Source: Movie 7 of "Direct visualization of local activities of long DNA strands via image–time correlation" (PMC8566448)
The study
The authors film purified bacteriophage T4 DNA (166 kbp, contour length 57 µm) by fluorescence video microscopy in a propanol–water solution containing a hydrophobic antagonistic salt (PPh4Cl), and use pixel-by-pixel image–time correlation to quantify how the DNA moves and changes shape. There are no cells in the sample.

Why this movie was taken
It is a crop (330 x 330 pixels, top-right region of dataset 12) chosen to follow one long strand that at the start is stretched between two junction points, possibly attached to the glass bottom. The salt is at low ionic strength, 1 mM. DNA is labelled with the dye YOYO-1. The camera was black and white; the colours were added afterwards, with green for high fluorescence (DNA) and blue for the non-fluorescent background. DNA in such samples can appear as extended strands or compact globules. Single panel, 100x oil objective, about 25 °C, camera rate about 30 frames per second; the playback interval of this file is not stated. No clock or scale bar in the frames.

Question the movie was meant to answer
How do the shape, length, brightness and position of the strand and its two ends behave over time?

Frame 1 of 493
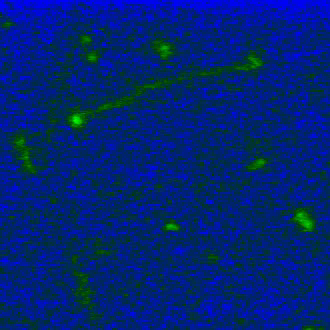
The system is purified phage T4 DNA, with no proteins or cells to fold or pull it. Each molecule is a 57 µm charged double helix that bends easily over micrometres, so thermal motion normally crumples a free one into a loose, fluctuating coil. Holding it extended costs entropy, and a strand pinned at both ends should pull back like a weak spring. Charge repulsion keeps segments apart, while the propanol–water solvent and the hydrophobic PPh4+ cation can alter that balance and, under some conditions, favour compact globules. YOYO-1 binds along the helix, so local brightness roughly reports how much DNA is packed into each spot.

Here one long strand spans two end points. Its middle is thin and dim, as expected for extended DNA, but it bends gently, so it is probably not fully taut. One end is a compact, bright spot holding much more DNA per area; the other is a looser, hooked cluster. Either could be slack DNA gathered at a glass attachment, or a second molecule; a single frame cannot show whether they are anchored. Neighbouring molecules range from compact spots to short, elongated forms, so several conformations coexist at 1 mM salt. The movie will test whether the ends hold and whether the strand stays extended.

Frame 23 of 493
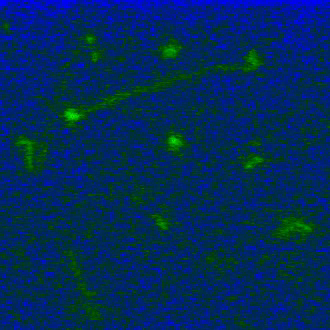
The strand behaves like a slack, tethered polymer: thermal kicks keep bending its middle while both ends resist retraction. The span changes from a broad arch to a kinked, S-like path and then nearly straight, without progressive shortening. The looser end stays almost in place as its hook tightens into a compact cluster, which suggests a firm attachment. The bright end wanders away from its partner by about a twentieth of the span and comes back, at times smearing along the strand. Its attachment may be looser, or slack DNA may be shifting around a fixed point. Without some constraint or drag on the ends, entropic tension should draw them together, so this supports anchoring without proving it.

A second, much fainter long strand is also stretched here. It runs from the upper edge of the view, close past the bright end, to the lower end of the short, elongated neighbour.

Below the strand, a compact, bright molecule gathers out of faint haze over frames 20–23. It probably diffused into focus, since no piece of the strand visibly broke away. The bright neighbour at lower right, compact until just before, now spreads and dims, consistent with a reversible coil fluctuation or partial defocus.

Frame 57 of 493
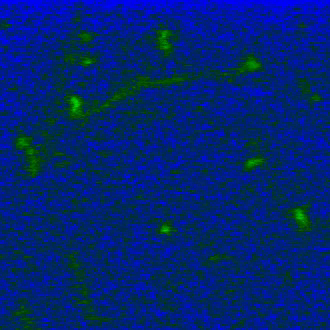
The strand stays extended while slack DNA at its bright end keeps rearranging, so the tether looks mobile at that end rather than failing. The bright cluster starts compact, sends a short tail toward the strand, swells into a broader, dimmer patch, then tightens into a short rod whose lower part faces the strand. Probably loose DNA, or a second molecule, is fluctuating around a junction near there. The opposite end changes shape but barely shifts, which strengthens the case for anchoring. Between them the strand passes from nearly straight to a clear bend without lasting shortening, as expected for thermal bending of a chain with some slack.

The compact molecule below the strand vanishes within a few frames, leaving only diffuse haze for a while, so it was probably free DNA passing through the focal plane. The lower-right neighbour gathers, spreads and tightens again, and the molecule just above the strand alternates between round and rod-like forms. This favours reversible coil fluctuations over permanent collapse, although tilt and defocus may contribute.

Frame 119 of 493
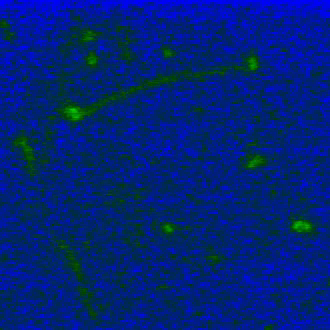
The tether now behaves like a chain held at two fixed points: its span does not retract while other DNA passes it. The bright end pulls in from a rod to a compact cluster and then mostly stays put, so its earlier wandering was probably slack moving around an attachment rather than the attachment slipping. The far end hardly moves. The strand goes from kinked to nearly straight and ends in a smooth arch.

Near the bright end, the strand carries a diffuse swelling around frames 67–76 and a compact bright spot at 84–92. The spot lifts off by 94 and moves away while the strand stays whole, so it was probably a separate molecule rather than slack; the swelling could be either. A patch leaves the far end at 73–83, and the bright molecule above the strand separates at 76 into a small, dim spot that stays and a body that leaves. All three depart toward the side to which the strand usually bows, so a slow net flow probably carries free DNA and leans on the tethered chain as well as thermal motion does.

At lower left, another faint strand persists at a different angle, so its own holds, not flow alone, must set its direction.

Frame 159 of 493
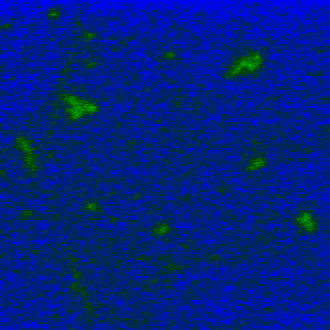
The strand parts mid-span within one frame and each half springs back to its own end, because DNA freed at one tip can regain the coiling entropy that tethering denied it. It is continuous at frame 149, has a narrow gap near its middle at 150, and by 151 the gap is about a fifth of the span. The recoil then slows, as expected when tension falls with shortening, and by 159 each half has gathered into a broad, irregular cluster around its original end. As the pieces shorten they brighten, as expected when the same YOYO-1-labelled DNA packs into less length. One recoiling tip is swollen, probably with relaxing segments bunching there.

Retraction in opposite directions, to places that barely move, shows that both ends were held and the gently bending strand was under tension. No other tethered molecule recoils at this moment, including the faint long strand beside the near end, so a sudden sample-wide change of flow or solvent is unlikely. Intercalating dyes such as YOYO-1 often cause light-driven DNA breakage [PMC6868158, PMC5687005], a probable cause here, but two joined molecules separating would look similar. The lobed clusters suggest relaxed coils, not collapsed globules.

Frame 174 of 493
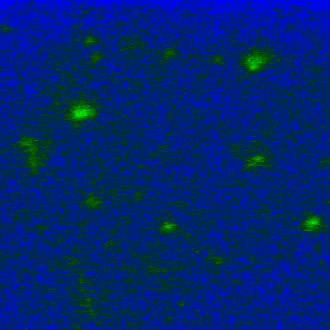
The two freed pieces have passed from fast recoil into slower coil relaxation: with no tension across the gap, each explores crumpled shapes around its own end. The piece beside the short, elongated neighbour stays stretched or lobed until frame 167, then gathers into a compact, brighter cluster by frames 169–171. Its partner tightens by frame 164, spreads toward the gap at 166–167 and tightens again. That reversal favours a fluctuating coil over irreversible globule collapse, although focus may contribute to the brightness changes.

The first piece swings away by about its own width and returns, while the second barely moves. Neither drifts off, so both probably remain tethered. No strand reappears between them, which supports a lasting separation rather than a brief excursion of the middle out of focus.

The elongated neighbour and the faint extended strands hold their shape, arguing against solvent-driven compaction across the sample. A faint spot lies beside the second piece from about frame 168, just after its lobe had reached that way, so it could be a small shed fragment or a passing molecule.

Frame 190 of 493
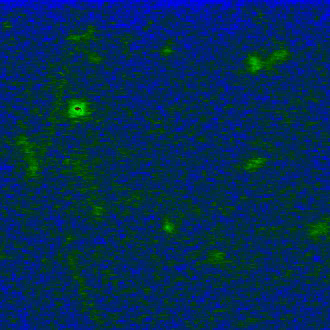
The two freed pieces keep sampling different coil shapes under thermal motion, with no tension left to align them. The piece beside the elongated neighbour lengthens into a rod by frame 182, contracts by 185, lengthens again at 187 and is compact by 190. Its dark centre is probably the brightest pixels exceeding the display scale, not a hole, so YOYO-1-labelled DNA is most concentrated there. This repeated breathing favours a soft coil over a stable globule, though tilt or focus could contribute.

The other piece tightens by frame 179, then from 182 extends an arm with a second lobe, pointing away from its former partner. Slack DNA probably unspools around a held point, since the original cluster stays put; a second molecule drifting alongside would look similar. The arm's direction argues against rejoining, and no strand crosses the gap.

The faint spot near this piece is gone by frame 177, so it probably drifted off or left focus. The lower-right neighbour also unfolds, swinging partly out of view, so such fluctuations are not unique to the broken strand.

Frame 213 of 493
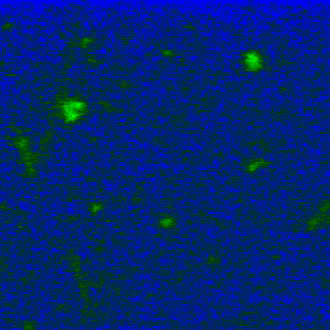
The two freed pieces now fluctuate as tethered coils around nearly fixed points, and the far piece takes back the slack it had let out. Its arm and second lobe fade and shorten through frames 194–201, a stub remains at 209, and by 213 the piece is one compact, brighter cluster. Gain in the cluster as the arm is lost favours retraction of its own DNA by entropic elasticity, although a separate molecule drifting away or into overlap is not excluded.

The piece beside the elongated neighbour loosens from its compact state into a lobed patch at 194–198, stretches into a dimmer rod at 205, concentrates again at 209 and is lobed once more at 213. Such repeated reversals fit a soft coil rather than a condensed globule. A spot just below it at 201 is gone by 205; it was probably a passing molecule, but could be a brief loop of the same DNA. No strand re-forms across the gap, and the elongated neighbour stays extended.

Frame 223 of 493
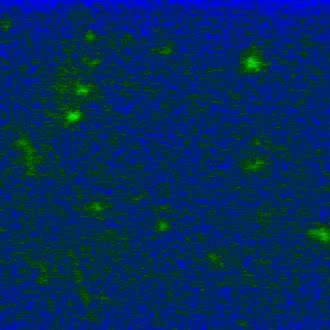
The piece beside the elongated neighbour now comes apart into separate bodies. It swells into a broad, dimmer patch by frame 216, then shows two bright spots at 218, which move apart by 220 with no DNA visible between them. One spot stays near the original attachment and is compact by 223. The other wanders above it, probably as free or loosely held DNA. A third, rod-like part next to the anchored spot fades into haze by 221–223, perhaps leaving focus.

A second dye-driven break, freeing a fragment, could explain this. So could two overlapping molecules drifting apart, or a connecting strand too thin and dim to see. The earlier lobed shapes may therefore have been partly more than one body, not just one coil breathing.

The far piece stays at its post, lengthening at 215–216 and rounding again by 218. The lower-right molecule gathers from a faint, extended form by 216 and then spreads, while the elongated neighbour stays extended, again arguing against sample-wide collapse.

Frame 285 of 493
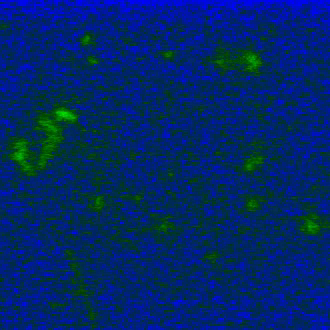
The second long strand loses its upper hold and recoils toward its base beside the elongated neighbour. Until now it had stayed stretched and very faint, running past the near piece. It brightens along its length by about 264, its free tip enters from the edge of view at 265–266, and by 275–277 the tip has withdrawn to the level of the anchored near piece. By 285 what remains is a shorter, thicker, brighter, wavy body. More YOYO-1-labelled DNA per length, with the lower end staying put, fits entropic retraction; the release or break itself lies at or beyond the edge of view. Its base nearly touches the neighbour's, suggesting a shared attachment, but overlap cannot be excluded.

The anchored piece becomes a rod at 244, rounds up by 254 and lengthens again by 285. It keeps its post while the second strand slides away beside it, so that strand was not what held it. The body it released climbs away by 233 and is no longer distinct at 244, favouring free DNA.

The far piece stays put and compact until about 282, then puts out a diffuse lobe toward its former partner and dims by 285. No strand bridges the original gap.

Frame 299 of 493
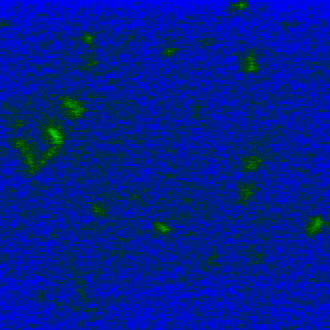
The second strand's rapid recoil has given way to slower relaxation. Its loose tip writhes and gathers DNA while its lower end stays pinned beside the elongated neighbour. The strand straightens at frame 287, packs a bright head at its tip by 290, bends into a hook at 294–297, and by 299 has a dense head on a thin stem. Tension vanishes at a free tip, so coiling there fits a tethered chain. The neighbour's upper part also switches between a bright bulb and a thin arm around the same lower point, strengthening the case for a shared attachment, or one molecule held mid-chain.

The far piece appears to lose DNA. The diffuse lobe it had put out separates from it by about 290 and is carried steadily to the edge of view by 299, while the piece left at the post is about 40% dimmer than before the lobe appeared. That step is too abrupt for gradual bleaching, so a fragment probably broke off, although an overlapping molecule drifting away would look similar. The anchored piece keeps changing shape near its post. The faint lower-left strand becomes irregular by 294–297; its near-disappearance at 299 is uncertain because the whole frame darkens.

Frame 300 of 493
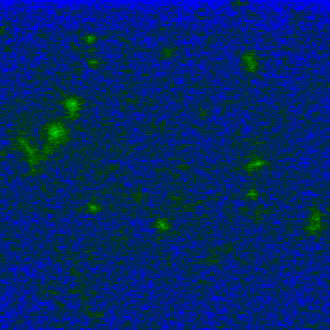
The second strand's loose end relaxes into a rounder coil while its lower end keeps its place, as expected for a tethered chain with no tension at its tip. Its dense, slanted head at frame 299 becomes a broad, round one at 300, and the stem fades to a faint trace. Slack may have moved into the head, or the stem may have blurred or tilted out of focus. The stem still points to the lower end of the elongated neighbour, which remains extended as a thin arm, so a shared attachment stays plausible but unproven.

The anchored piece also gathers, from an oblique rod into a compact, brighter spot with a short tail, without leaving its post. In contrast, the lower-right molecule lengthens and dims, so this is not sample-wide collapse.

Several molecules change shape markedly in one frame yet hold position. That suits rapid coil fluctuation, though the time between these frames is unknown. The faint lower-left strand is still not clearly visible.

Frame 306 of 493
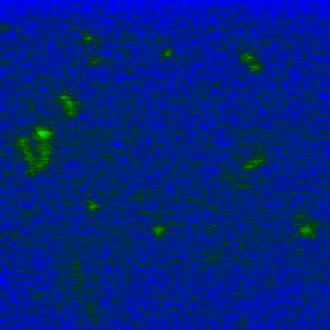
The second strand still behaves as a coil tethered at one end: its loose tip keeps repacking while its base stays beside the elongated neighbour. The round head tightens by frame 302, smears along an oblique axis at 303–304, then becomes a small dense cap at 306 as the stem below grows thicker and brighter. DNA may be paying back out of the head into the stem, although refocusing would look similar. The stem is visible again from 301, so its fading at 300 was not detachment. At 306 its base merges with the neighbour's into a U, supporting a shared attachment, but at 303–305 a gap separates them.

The anchored piece unpacks from a compact spot into a rod whose lower end barely moves, as for a coil held there. The far piece, dimmer since its lobe left, resolves into two close lobes at its post, either uneven packing along one chain or two bodies.

The faint lower-left strand reappears, so its earlier loss was visibility, not collapse.

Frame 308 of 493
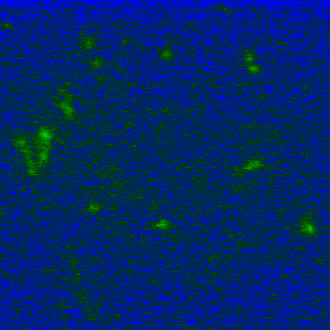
The system is still fluctuating around fixed points, with no new break, release or recoil over these frames. The second strand keeps its dense tip and thick stem. Its base and the neighbour's blur into one body at frame 307, then at 308 the two form a narrow V with a thin dark gap between them. The U shape at 306 is therefore weaker evidence for a shared attachment than I suggested: two molecules held close together would blur and separate in the same way, although a thin DNA link too dim to see remains possible.

The anchored piece tilts at 307, then by 308 concentrates its DNA at the lower end, leaving a faint trace above. That fits a coil shifting slack around a hold there, though tilt out of focus would look similar. The far piece's two lobes change in relative brightness but stay close together, consistent with one unevenly packed chain or two neighbouring bodies.

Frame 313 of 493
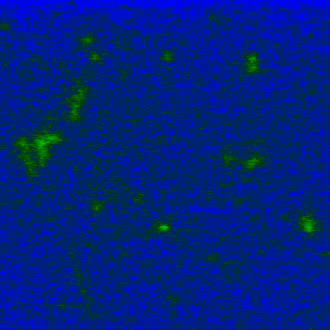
The tethered DNAs keep rearranging around their holds, with no clear new break or recoil. The second strand's tip, dense and compact at frame 308, folds over from 309 and becomes a sideways arm on a still-bright stem by 313, as expected when thermal motion bends a tension-free end. Its base touches the neighbour's at 311–312 and is separate again at 313, so a shared attachment remains unresolved.

The anchored piece spreads out of its compact state into a longer, dimmer rod. Its upper end swings across while its lower end shifts much less, which supports a hold near the bottom.

The far piece keeps its two close lobes at its post. Below it, a faint body passes a different molecule, a short oblique rod: it lies at the rod's lower side at 309, beside it at 311 and slightly above that level at 313, with no visible link. That progress favours free DNA drifting past over slack of the rod itself.

The lower-right molecule gathers and brightens by 311, then lengthens slightly, so these fluctuations are not synchronized.

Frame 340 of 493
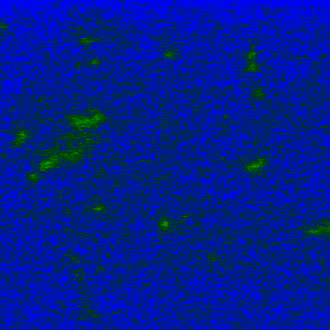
The elongated neighbour now appears to part mid-length, its DNA gathering at both former ends. It is still a continuous arm at frame 332, but at 333 compact spots sit at its top and base with no visible DNA between, and both remain at 340. This repeats the first strand's break on a shorter span, and again within one frame, so I should correct the idea that only its base was held: the upper end probably was too. Another YOYO-1-driven break is likely, though a link too dim to see is possible. The base spot lies apart from the second strand's base, further weakening the shared-attachment idea.

The second strand unfolds obliquely by 317, blurs at 327, then reaches the anchored piece at 330–331 before withdrawing by 335. Their renewed closeness at 340 could be overlap or brief contact, not joining. The anchored piece compacts, then spreads sideways near its post.

The faint body beside the oblique rod below the far piece is gone by 317, favouring a passing molecule. The faint lower-left strand stays extended, so these changes remain local.

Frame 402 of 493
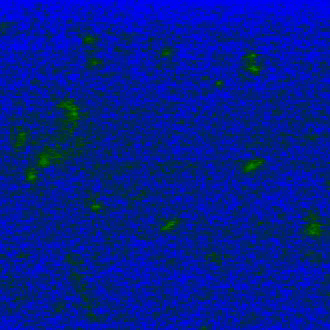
The remaining DNA keeps fluctuating around fixed points, with no clear new break. The elongated neighbour's two end spots stay in place through frame 402 with no visible DNA between them. This persistence makes a real break more likely than a brief loss of focus, though a very dim link is still possible.

The second strand pivots about its lower end, forming a sideways rod at 350 and fanning into haze at 361–371. It gathers a dense head by 381, becomes a short, bright, steep rod at 392, and is a compact base with faint haze by 402. A free tip sweeping through solution, partly out of focus, would do this.

The anchored piece spreads at 371, contracts into its brightest spot at 392, then reopens into a curved, dimmer chain by 402. That reversal argues against stable globule collapse. Its tail points toward the second strand, but the haze between them does not establish a connection.

The far piece stays at its post, alternating between two close lobes and one short body, so it too remains held and fluctuating on a smaller scale. A faint spot just below it at 340 reaches its lower side by 343–350 and is gone by 355, probably free DNA passing.

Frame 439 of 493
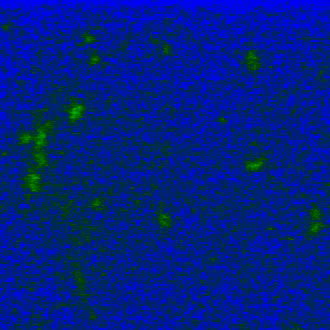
The second strand pays its DNA back out from a compact base and sweeps its free tip through solution. It is an upright rod with a hazy side arm at frame 414, steep at 421, fanned at 427, and a long, two-lobed arm toward the anchored piece at 433–439. Its lower end shifts little, so this fits a tethered coil re-expanding, not a stable globule. A gap to the anchored piece remains, so they have not joined.

The anchored piece gathers by 408 and stays mostly compact and bright, in a quieter phase.

Below, a compact molecule, distinct at 421, moves toward the elongated neighbour's base by 433 and is no longer separate at 439. The base spot is then larger and brighter, so the visitor may overlap it or have bound, though it could equally have left focus; the haze below leaves that open. A similar spot at 408 may be the same molecule. Its travel, while the far piece holds its post, contrasts free DNA with tethered DNA. The neighbour's two ends remain unbridged.

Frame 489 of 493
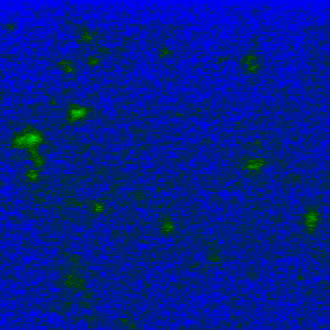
The second strand alternates between gathering and unfolding, the behaviour of a coil held at its lower end with no tension at its tip. It swells over the neighbour's top spot at frame 447, thins into haze reaching toward the anchored piece at 456, and contracts into a bright bent chain at 464. It broadens at 472, rises as a long rod at 481, and ends as a dense cap on a thin stem. The cap merges with the top spot, but the two were separate at 456 and 481, so overlap or brief contact is likelier than joining.

The base spot is small again by 447, weakening the idea that the visitor bound there. The anchored piece unfurls a tail toward its former partner at 472, then recompacts by 489. Slack DNA is likely, a passing molecule possible. The far piece holds, and the gap stays unbridged.

The faint lower-left strand stays linear and extended through 487. At 488–489 a brighter, diffuse body that had been beside it overlaps its middle, so the change there is probably a free molecule drifting across rather than release of the strand.

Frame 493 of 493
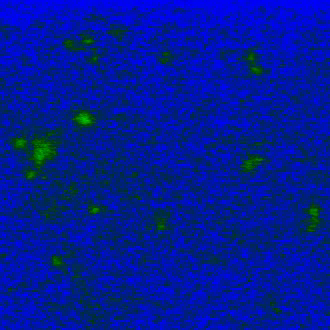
The second strand lets its dense cap slump back toward its base while that base stays put, as expected for a tethered coil with a tension-free tip. The cap moves down into the stem through frames 490–491, and by 493 its DNA is spread as a short, dimmer fan. The neighbour's top spot stays where it was and is clearly separate from 492, so their merging was overlap or brief contact, not joining.

At lower left, the faint strand is again a straight line, still extended at 493, while the bright body that had crossed it moves off its middle to beside its upper end. The strand therefore did not recoil; the body is probably free DNA drifting past.

The anchored piece rounds up with only a small shift, and the far piece stays as two dim spots at its post. The original gap is still unbridged at the end, so the break appears permanent, while both halves remain soft, fluctuating and held.

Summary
The system is purified T4 DNA held at points, probably on the glass, while thermal motion bends and coils whatever is free. Free molecules also drift steadily to one side, the side toward which the long strand usually bows, so a slow net flow probably leans on the tethers too. Entropic elasticity pulls a stretched strand inward. Through frame 149 the long strand bent without lasting shortening, then parted mid-span at 150. By 159 each half had recoiled to its own end, and the gap never closed. The half beside the elongated neighbour kept alternating between compact and extended forms and separated into several bodies at 216–223, some of which left. The far half put out a lobe at 282–285 that detached and drifted away by 299, leaving a smaller piece that ended as two dim spots. A second long strand, faint but stretched from the start, recoiled to its base beside the neighbour when its upper end came free, its tip crossing the view from 265. The neighbour itself parted between 332 and 333, leaving two persistent end spots. The faint lower-left strand stayed extended to the end.

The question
The movie answers it largely. Shape and length: an extended, bending strand through 149, a gap of about a fifth of the span by 151, and clusters by 159 that stay separate. Position: both ends, then both halves, change shape but stay near their original places to the last frame, so anchoring is likely though not directly shown; the near half keeps its post even as the second strand slides away beside it. Brightness rises locally on recoil, as expected when labelled DNA packs closer. Later the far half's signal is steady until about 282, then falls by roughly 40% and stays lower, a step that fits lost DNA better than gradual bleaching. Display scaling, focus and overlap prevent a true DNA count. Without a scale or time interval, lengths and rates remain relative, and the cause of separation is not shown.

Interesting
Sudden separations recur: the main strand at 150, probably its near half around 217–220 and its far half at 283–290, the second strand's upper hold just before 265, and the neighbour at 333. Dye-driven photobreakage, known for intercalating dyes [PMC6868158], is plausible with moderate confidence; a tether letting go would explain the second strand equally well. Varying light dose and dye, with and without an oxygen scavenger (used to suppress photonicking of YOYO-1-stained DNA [PMC3799460]), would test whether breakage follows exposure.

Both halves seem to shed pieces after the main break, when they are no longer stretched between two holds. If these are real breaks, high tension is not required. Bodies that merely overlapped the clusters and drifted off could mimic this; the far half's long steady signal before its step makes that less likely there. Labelling molecules with different dyes would separate the two.

Free DNA drifts while tethered DNA stays, which is itself evidence for anchoring. Stopping or reversing the flow would show how much of the strand's bow is drag and how much is slack.

